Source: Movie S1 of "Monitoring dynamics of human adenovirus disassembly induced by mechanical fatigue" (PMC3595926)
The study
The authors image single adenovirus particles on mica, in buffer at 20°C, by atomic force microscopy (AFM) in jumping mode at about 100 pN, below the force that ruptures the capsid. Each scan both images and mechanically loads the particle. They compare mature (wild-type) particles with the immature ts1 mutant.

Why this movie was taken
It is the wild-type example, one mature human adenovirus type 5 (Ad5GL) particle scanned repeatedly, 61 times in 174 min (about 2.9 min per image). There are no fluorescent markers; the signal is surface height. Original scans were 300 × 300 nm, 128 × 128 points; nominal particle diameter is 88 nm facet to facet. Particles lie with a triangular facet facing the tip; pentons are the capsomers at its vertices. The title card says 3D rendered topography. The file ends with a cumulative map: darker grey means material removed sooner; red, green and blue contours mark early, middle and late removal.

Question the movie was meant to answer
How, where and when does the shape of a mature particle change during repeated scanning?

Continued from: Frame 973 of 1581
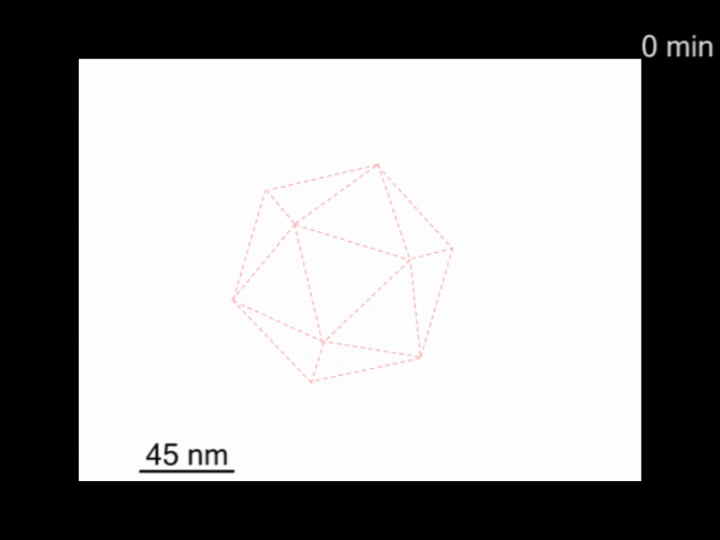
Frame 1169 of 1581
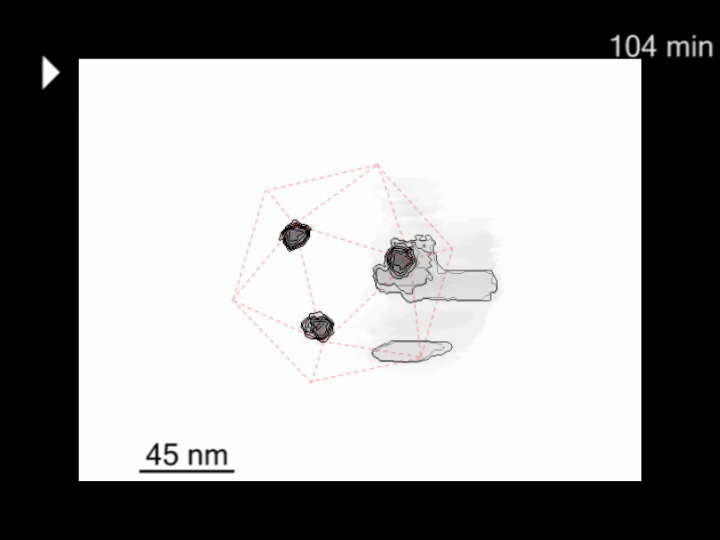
The adenovirus first loses all three pentons of the upper facet, then its shell fails beside one empty vertex. Loss registers at the first corner by 11 min, with a trace at the second by 17 min, and at all three by 28 min, matching the order of the authors' marks. Each patch stays about 15 nm wide through 73 min, close to a penton's size, while the facet centre is spared. This supports the two-stage reading: neighbouring hexons can hold together around the holes. Their darkening records time since loss, not deeper pits.

From 79–84 min, loss spreads from the first corner onto the adjoining flank, and by 104 min it covers much of that side, probably as hexons leave. A separate patch near a flank vertex suggests more than one weak point. The straight bar beyond the outline follows the scan lines, so its shape is probably tip-related.

The map thus agrees with the relief that crumbling starts at the oldest empty vertex. Since the other two holes stay compact, penton loss alone is insufficient.

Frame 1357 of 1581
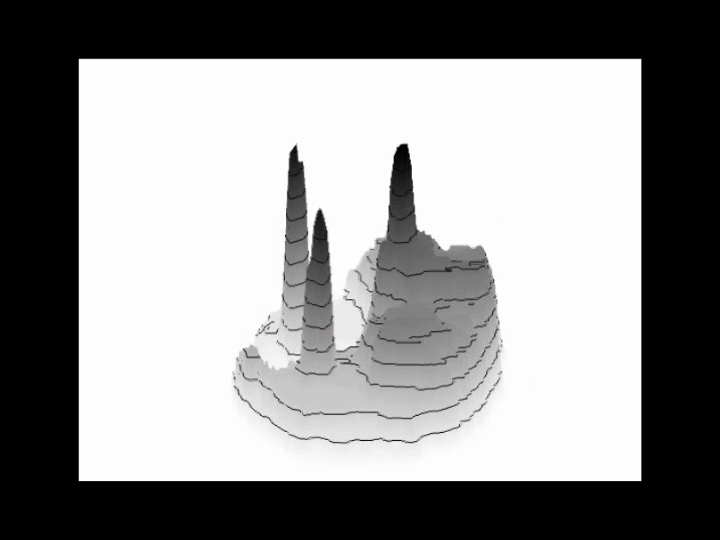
The shell now fails in bursts, with broken front and empty vertices both mattering. By 121 min the whole flank beside the first lost penton is gone, and by 138 min loss has crept only to a neighbouring flank vertex, while a small separate patch appears at another vertex across the particle. By 146 min loss bridges from the front to the hole emptied last, at 22 min, which had stayed compact for over 100 min. By 154 min it has swept along the adjoining side and joined the separate patch; it then slows. Hexons probably hold until enough neighbours are missing, then leave in groups.

Around the hole emptied at 17 min, the map leaves the shell largely unmarked, with only pale loss at the end, and the facet centre stays blank through 171 min. Yet in the relief the high island over the facet centre fell between about 149 and 157 min. The map therefore does not record every drop in height. The shell there may have sunk as the core beneath it gave way, or the map may apply a threshold, so the blank area need not be intact shell.

The final relief plots time since loss, so its three spires mark early penton release, not surviving protein.

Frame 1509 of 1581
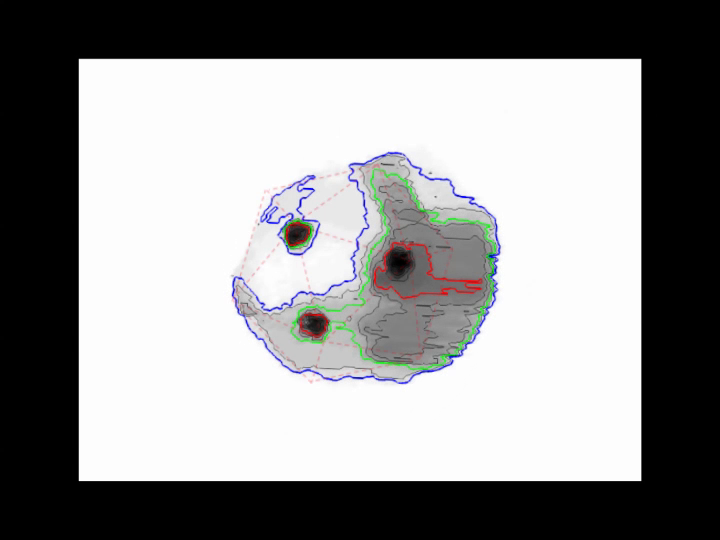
The capsid undergoes no new change here: the map is only rotated back to a top view and contoured, and this shows how differently three empty vertices fared. Around the hole emptied at 17 min the early, middle and late contours nest tightly, so on this map its neighbouring hexons held almost to the end. At the one emptied at 22 min, loss stays compact early, then the middle contour links it to the main breach by a neck no more than about one hexon wide, near the edge joining the two vertices. Hexons there probably weakened because support was missing at both ends. At the first, emptied at 11 min, even the early contour spills onto the flank, though its straight bars follow the scan lines. The 17 min hole is older than the one that was linked, so age alone does not decide a vertex's fate.

Flat terraces beside the first vertex mean many hexons left nearly together, as expected of cooperative failure. The late contour leaves the facet's centre outside. In other work the nine central hexons of a facet come away as a stable plate, without those around the penton (PMC3386624). A plate here could have sunk whole, since the relief showed the summit falling before the end.

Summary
A mature adenovirus shell is held together by contacts between hexons, the pentons at its vertices and minor cement proteins. Repeated gentle tip contacts probably help thermal motion break the weakest of these contacts. The particle began largely whole. The authors mark penton release at the three corners of the upper facet at 11, 17 and 22 min, and the map outlines loss at all three by 28 min. The hexons between them held: at 56 min the summit still stood high. A notch opened at the first empty vertex from about 64 min, crumbling was marked there at 70 min, and most of the adjoining flank was gone by about 104–112 min. The front then advanced in bursts, with a sharp collapse between 146 and 154 min, as expected if hexons hold until too many neighbours are missing. Lumps, probably partly shed capsomers, accumulated on the mica. At 174 min a low remnant survived, perhaps lower shell with exposed DNA–protein core, which height alone cannot distinguish.

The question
For this particle the movie answers where and when fairly clearly, and how only partly. Loss starts at the three upper vertices (authors' marks before frame 597; map, frame 1169), pauses, then spreads from the first of them across the neighbouring flank from 64–70 min (frames 785 and 285). It reaches the opposite side late (frames 857 and 1357), and frame 1509 summarises the order. The two viewings label the same scan up to about 5 min apart, so times are good to one or two scans. The mechanism remains inferred: individual hexons are not resolved, a drop in height could be removal or sinking, and lower vertices are hidden. Relief and map even disagree at the facet centre, which sank in the relief but stayed almost blank on the map. One particle, with no unscanned control, cannot separate fatigue from spontaneous loss. The paper's two other mature particles also begin with penton loss, but their timing differs.

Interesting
1. Three empty vertices met different fates: the first emptied seeded the breach, the last was linked to it through a narrow neck, and the middle one stayed compact on the map almost to the end. Age alone therefore does not decide. Local cement proteins or load direction may decide where crumbling starts. The difference is well supported here, its cause is not; the first flank to fail also carried scan streaks. Test: rotate the scan direction across many particles.

2. The shell stood for about 48 min, some 17 scans, between the third marked penton loss and the marked start of crumbling. A penton-less shell may be metastable, which could separate early uncoating from genome exposure. The pause is clear here but not general: in the paper's other mature particles crumbling was marked 6 min after the third penton in one, and before the last marked penton in the other. Test: stop scanning after penton loss, wait, then rescan, while a DNA-binding dye reports genome access.

3. Loss formed flat terraces and came in bursts, suggesting that hexons leave in groups. From other work, disrupted adenovirus releases groups of nine central-facet hexons bound by protein IX, without the hexons around the penton (PMC3386624). This is tentative, since tip tracking can also produce straight-edged steps. Test: high-speed AFM of particles lacking IX, and electron microscopy of the shed material.

